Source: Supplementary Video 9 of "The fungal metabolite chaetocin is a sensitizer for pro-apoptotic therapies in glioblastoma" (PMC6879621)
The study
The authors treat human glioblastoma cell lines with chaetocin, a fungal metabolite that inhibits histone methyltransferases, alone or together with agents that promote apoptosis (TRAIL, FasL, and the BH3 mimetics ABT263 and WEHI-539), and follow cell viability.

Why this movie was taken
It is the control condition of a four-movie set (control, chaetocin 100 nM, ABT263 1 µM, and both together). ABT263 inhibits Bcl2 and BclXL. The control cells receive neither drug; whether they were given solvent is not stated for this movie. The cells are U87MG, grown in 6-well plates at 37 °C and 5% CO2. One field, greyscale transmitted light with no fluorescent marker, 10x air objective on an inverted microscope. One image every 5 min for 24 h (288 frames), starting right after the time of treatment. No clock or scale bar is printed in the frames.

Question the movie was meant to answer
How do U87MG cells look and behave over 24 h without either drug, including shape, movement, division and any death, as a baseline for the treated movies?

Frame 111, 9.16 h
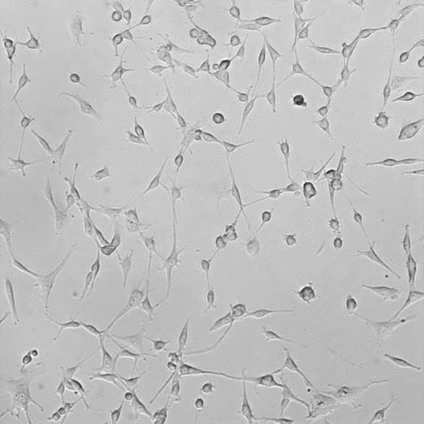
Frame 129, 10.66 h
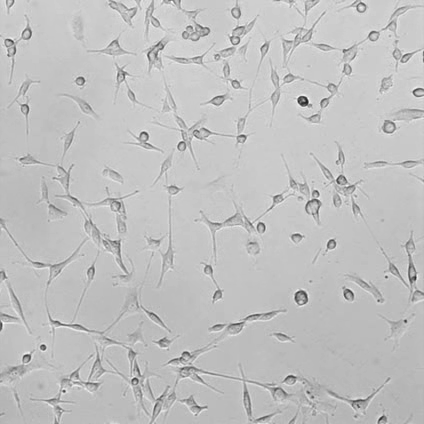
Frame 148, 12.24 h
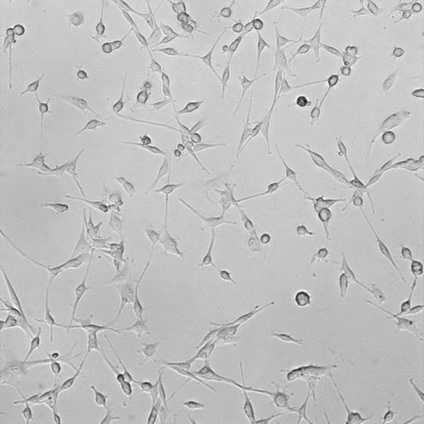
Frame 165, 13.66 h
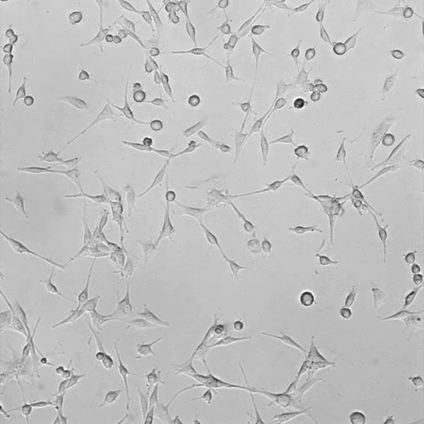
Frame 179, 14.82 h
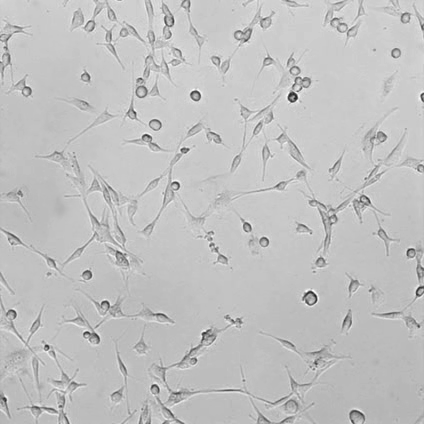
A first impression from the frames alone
One cell appears to round up three times before it divides. The notes treat these as separate events, but the sampled frames probably show a single cell. A bipolar cell shortens from 8.24 h and is a smooth sphere by 9.16 h. It re-spreads as a long spindle (10.66 to 12.24 h) and is a sphere again at 13.66 h. It puts out a ruffle and a tether at about 15.66 to 16.3 h, smooths by 16.41 h, stays round to 21.24 h and is a similar-sized touching pair by 21.82 h. The roughly five-hour mitosis in the summary may therefore be the last of several rounding bouts. Mitotic slippage followed by a new cycle does not fit easily, because the gaps of a few hours are shorter than a normal cell cycle. Inference: adhesion release and cortical rounding can run ahead of, or be uncoupled from, commitment to mitosis, for example by reversible entry before the point of no return, or because a poorly adherent cell is entering mitosis late.

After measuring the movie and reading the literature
One glioma cell rounds up repeatedly before dividing
One untreated brain tumour cell rounded up and flattened again at least three times over about 20 hours before splitting in two; loose attachment is the likeliest reason, but its cell-cycle state could not be tested.

What cannot be tested comes first: the movie has no chromatin, CDK1 or adhesion marker, so why the cell rounds, and when it enters mitosis, stay inferred.

What is seen is firm for one cell. In the 5-min frames, the spindle at 8 h, the sphere at 9 h, the spindle at 10.3-12.1 h and the rounded cell from 12.3 h are the same isolated cell. It divides at 21.24 h: smooth in frame 255, violently irregular in 256, two touching round cells by about 261, one of which later spreads. No splice explains this, though automatic tracking failed after frame 195 and the later identity rests on the frame sheets.

The reader's count needs correcting. The 'third' rounding near 16.4 h is ruffling and a tether within one rounded phase. But the cell had also rounded at 2.4-3.1 h and 4.2-6.7 h, re-spreading each time. That makes four secure bouts, three re-spreads and one division; a fifth bout at the start is likely.

Does this mean reversible mitotic entry? Thirteen of 84 rounded tracks in the field, about eleven cells, re-spread as single cells, and thirteen gave a pair or apparent pair (unblinded, by eye). Rounding without an immediate division is therefore ordinary here, and loose attachment is the simpler account, at about 65%. Evidence against it is real: those re-spreading neighbours were smaller (radius 3.5-5.0 px) than the focal cell (5.25-5.5), which was as large as dividing cells. Its last sphere enlarged from 5.45 to 6.27 px over 3.6 h, and some other cells also stayed round for 2 to 7 h before an apparent division, against roughly 45-90 min for three clear examples. A prolonged mitosis is not excluded. No metaphase plate could be resolved, even in known dividers.

The reader's narrower warning, that time spent round may overstate mitotic duration, is supported for this one cell; the commitment mechanism is not.

Repeated rounding also occurs in two of three other movies scored, both drug-treated, but not clearly in the other control, and no second cell was securely followed through several bouts to division.

The source paper's text, Fig. 3 and supplement text report only viability and cell counts; supplementary pages were not viewed as images. The nearest known work is active interphase rounding after partial detachment (PMC10165398), and oscillating rounding in drug-prolonged prophase (PMC11962124). What remains new is one spontaneous, drug-free case followed to division. A histone marker with a CDK1 or FUCCI reporter would decide.

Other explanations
1. Reversible mitotic entry (antephase or prolonged prophase), about 15%. For: division-sized from the early bouts; ends in division; drug-prolonged prophase in HeLa shows rounding and reattachment (PMC11962124). Against: there it came 1-2 h before envelope breakdown under a PLK1 inhibitor, here bouts span about 19 h without drug; 13 of 84 tracks re-spread with no division seen just after. Test needed: chromatin plus CDK1 reporter; not possible here.
2. One continuous mitosis from 12.3-13.7 h, about 12%. For: unbroken rounding to division at 21.24 h; other long rounded phases exist (42, 84). Against: ruffles, tether and displacement at 189-200; tracks 19, 65, 118 took roughly 45-90 min. A mitosis of up to about 3.5-4 h within the smooth phase is not excluded, and radius rises through it.
3. Amoeboid-type migration switching: a variant of the best account, not separable; little displacement after 210.
4. Identity swap or artefact, about 3%: isolated cell, frame-by-frame continuity.
5. Final event is death, about 3%: two bodies persist and one spreads.
6. Slippage and a second cycle, about 2%: gaps of 2-3 h too short.

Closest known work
Nearest, opened in passages: PMC10165398: partial de-adhesion makes interphase cells actively round via actomyosin/ERM, and they can respread; also names interphase rounding in mesenchymal-amoeboid switching. Differs: enzyme-induced, not spontaneous, not followed to division.
Opened in passages: PMC11962124: PLK1-inhibited HeLa cells in prolonged prophase repeatedly round and reattach. Differs: drug, chromatin-verified prophase, 1-2 h.
Opened in passages: PMC8306299: untreated U251, about 50 min from round-up to segregation; different line.
Abstract only: PMC4807848, PMC6122981, PMC9106588.
Left as new: one untreated U87MG cell documented through at least four spontaneous rounded bouts and then a division. Eight searches found no such record; that is weak evidence of absence.

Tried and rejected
Size as discriminator: came out against the simple reading, since focal early spheres were division-sized and larger than the re-spreaders. Ring radius/depth as mitotic-entry marker: gradual rise over 210-255, somewhat faster 250-255; cannot date entry, and optical edge may not equal volume. Metaphase plate in zoomed spheres: not resolvable in the focal cell or in known dividers, so its absence says nothing. Automatic tracking failed after about frame 195. MOESM2 scoring returned no sheet. A control-versus-drug comparison of rounding frequency was not possible: contrast differs and thresholds were not matched.

